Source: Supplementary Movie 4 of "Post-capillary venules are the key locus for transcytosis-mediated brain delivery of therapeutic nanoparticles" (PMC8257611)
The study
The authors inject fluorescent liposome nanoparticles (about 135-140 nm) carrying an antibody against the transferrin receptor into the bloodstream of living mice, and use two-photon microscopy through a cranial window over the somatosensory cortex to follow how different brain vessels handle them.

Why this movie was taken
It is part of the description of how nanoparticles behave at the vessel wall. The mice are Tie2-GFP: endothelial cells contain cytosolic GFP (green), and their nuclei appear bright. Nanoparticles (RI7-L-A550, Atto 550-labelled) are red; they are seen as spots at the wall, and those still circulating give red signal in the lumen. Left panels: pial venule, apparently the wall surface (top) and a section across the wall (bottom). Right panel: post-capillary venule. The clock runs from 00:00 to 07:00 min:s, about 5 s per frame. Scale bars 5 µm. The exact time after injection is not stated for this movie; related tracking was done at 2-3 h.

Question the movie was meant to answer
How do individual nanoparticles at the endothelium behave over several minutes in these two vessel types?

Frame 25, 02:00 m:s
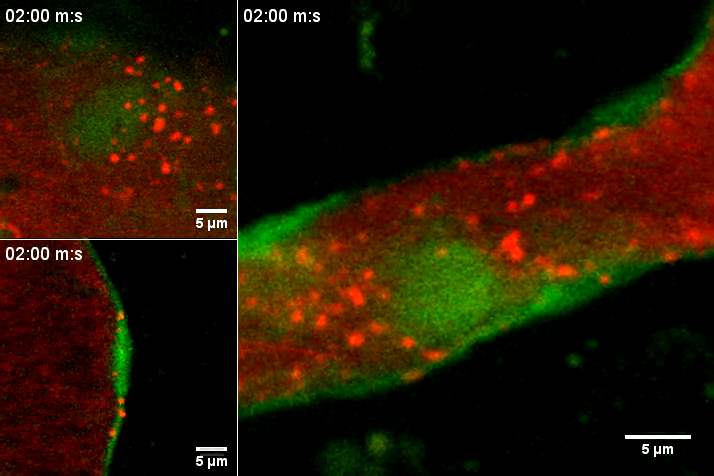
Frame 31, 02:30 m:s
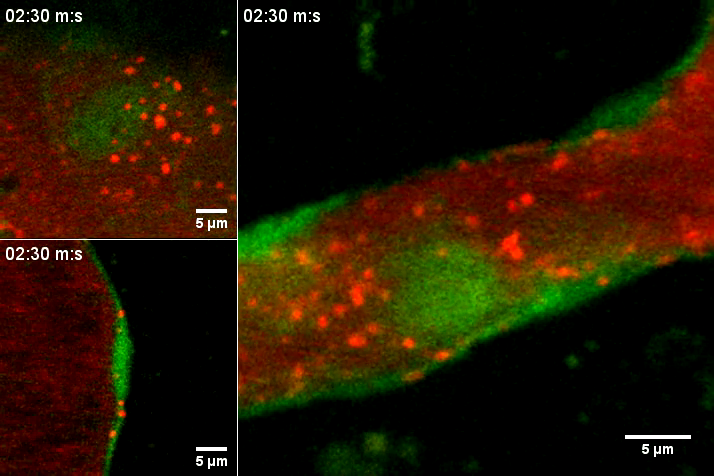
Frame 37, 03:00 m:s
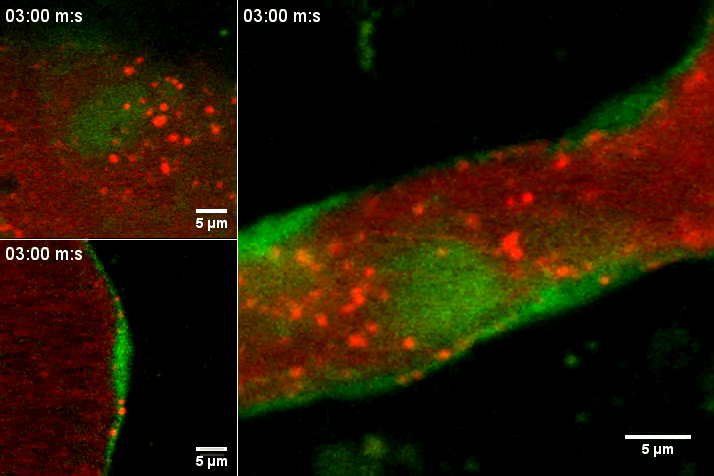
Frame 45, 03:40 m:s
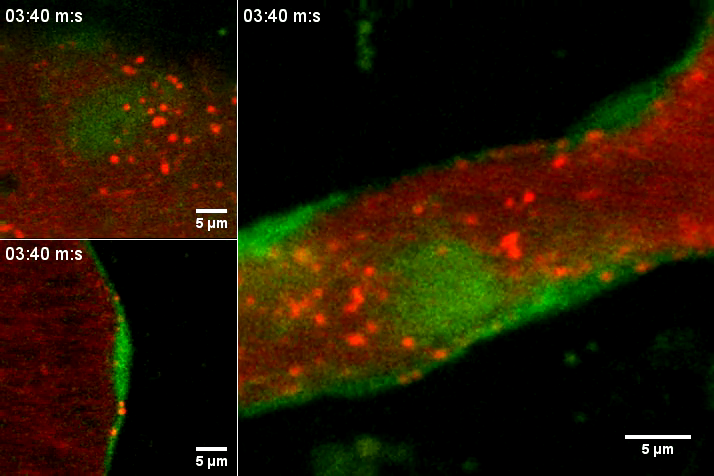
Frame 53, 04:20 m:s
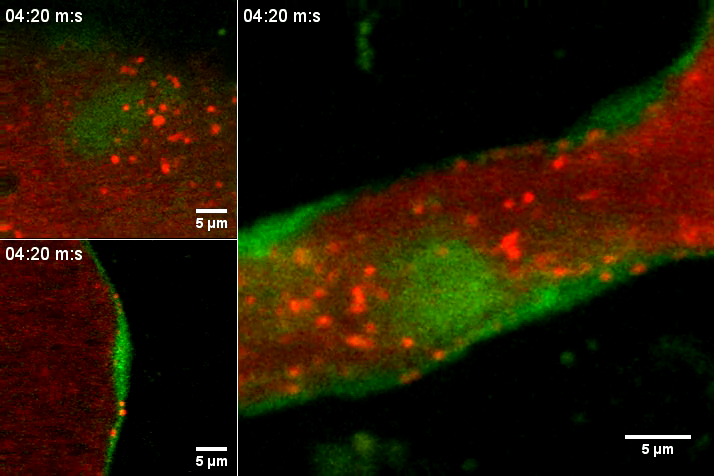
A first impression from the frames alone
Slow particles move toward the nucleus from opposite directions, while the pial leader moves away. Seen: at about 0.01-0.03 µm/s, particles on opposite sides of the nucleus creep in opposite directions along one vessel, both toward the nucleus. Inference: uniform drag by blood cannot push both inward. Known: microtubule-based traffic often gathers organelles near the nucleus. The net speed is far below a continuous motor run, so frequent pausing, membrane flow or actin-linked drift must be considered. The outward pial leader shows that inward movement is not universal.

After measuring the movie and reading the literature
Trapped nanoparticles creep inward along one vein
In one small brain vein, four nanoparticle spots at the vessel wall creep 2 to 5 micrometres from opposite sides in the direction of a cell nucleus, but other spots move away and one cell cannot show that the nucleus is their goal.

First, what is missing. The claim of movement toward the nucleus needs many cells, visible cell borders and a block of microtubules or dynein. None can be had from this movie. The one test of bias that could be run is borderline here and negative elsewhere.

Brain endothelial cells take up antibody-coated liposomes, and the paper shows that in venules these gather near nuclei. The first reader saw particles on both sides of one nucleus creeping inward.

The creep is real for four particles, chosen by eye, in one post-capillary venule. On the right, one follows the lower wall for 3.6 µm and another the inner face for 4.8 µm, both leftward; on the left, two cover about 2 µm rightward. Means are 0.011-0.017 µm/s, 20-second peaks 0.02-0.06 µm/s. Two resting spots shift 0.4 µm or less over the film. Landmark drift agrees to 0.1-0.2 µm. Drift or contraction cannot make these tracks, and opposite directions in one vessel exclude common drag by blood, as the paper's flow analysis also indicates. The right spots brighten twofold, so they may change depth too.

The nuclear goal is not shown. Of unpicked track fragments, 12 of 16 point inward (p=0.038), but joining two pieces of one particle leaves 11 of 15 (p=0.059). In frames 1-21 movers are balanced, 5 in and 6 out. Moving the assumed centre by more than 10 µm hardly changes the result. The right spots stop 6-10 µm outside the nuclear edge, beyond the paper's 0.5-2.5 µm peak and nearer to another bright GFP thickening. In the pial face, 19 tracks go in and 12 out (p=0.24); in the pial section the leader leaves the nuclear region while a dimmer spot approaches. Movie 5 tracks run both ways, without labelled nuclei. None of four opened movies can test the point.

My reading is active transport inside the cell (about 75%), with a true inward bias in this cell at about 40%. The mean speed is far below the µm/s of endosome runs in culture. At 5 s per frame, bursts and rests could blend into creep, so speed does not identify the motor. Mechanism is untested.

The paper already has perinuclear gathering, non-diffusive motion and flow independence (Fig. 5). I found no distance-to-nucleus tracks in the parts read or searched. Inward endosome transport has been measured in cultured endothelial cells (PMC7737607). What remains is a small in vivo illustration. Radial tracking in more Tie2-GFP cells would decide it.

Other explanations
1. Two-way transport along the cell's long axis with no nuclear goal: 50%. For: Movie 5 both ways, broad scan, frames 1-21 balanced, no pial bias, one cell. Against: 11 of 15 inward in frames 21-66.
2. Right spots heading for another nucleus or organelle cluster in a different cell: 35% for that side (overlaps with 1). For: GFP thickening at x 312. Untested: cell borders.
3. Blood drag on surface-bound particles: 5%. Opposite directions in one vessel and the paper's flow analysis speak against it.
4. Stage drift, contraction or focus: 3%. Static spots move 0.4 µm or less. Focus may explain the brightening of the right spots, not several µm in xy.
5. Leukocyte carrying particles: 5%. Single small spots following the wall; no cell body seen.
6. Actin or membrane flow instead of microtubule motors: cannot be separated here.

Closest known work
PMC8257611 (opened), nearest: same movie; perinuclear gathering and flow-independent, non-diffusive motion. Left as new: four tracks measured relative to a nucleus in one venule.
PMC7737607 (opened, passages): cultured human endothelial cells; retrograde endosome motion scored by distance to nucleus over time, with dynein/KIFC1. Same kind of measurement, not in vivo, no nanoparticles.
PMC3167862 (opened, passages): Rab5 endosomes in cultured cells; dynein drives 85-98% of long inward runs, bursts at µm/s with pauses; far faster, sampled at 28 frames/s.
PMC6175443 (opened, passages): high-affinity TfR antibody in vesicles around nuclei of cultured brain endothelium; still images.
PMC6542060 (opened; one keyword passage): brain endothelial lines; no speeds found.
PMC4930482 (not opened, abstract opening only): perinuclear vesicle cloud and mobile periphery.

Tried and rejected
Drift with the fixed scale bar in view was biased to zero; repeated with it masked. Forward following of three of the particles locked on static spots (RW1/RW, Rin, L310) and is discarded; backward following from the parked positions agrees with the kymographs. This needs a human choice of end point. First Movie 5 scale was wrong; corrected in a check. Checks failed with code errors. The mean inward shift of all tracks (0.12-0.18 µm, Wilcoxon p 0.0007-0.0024 in frames 21-66) is comparable with registration residue and is not used. p=0.038 was withdrawn after joining fragments (p=0.059).

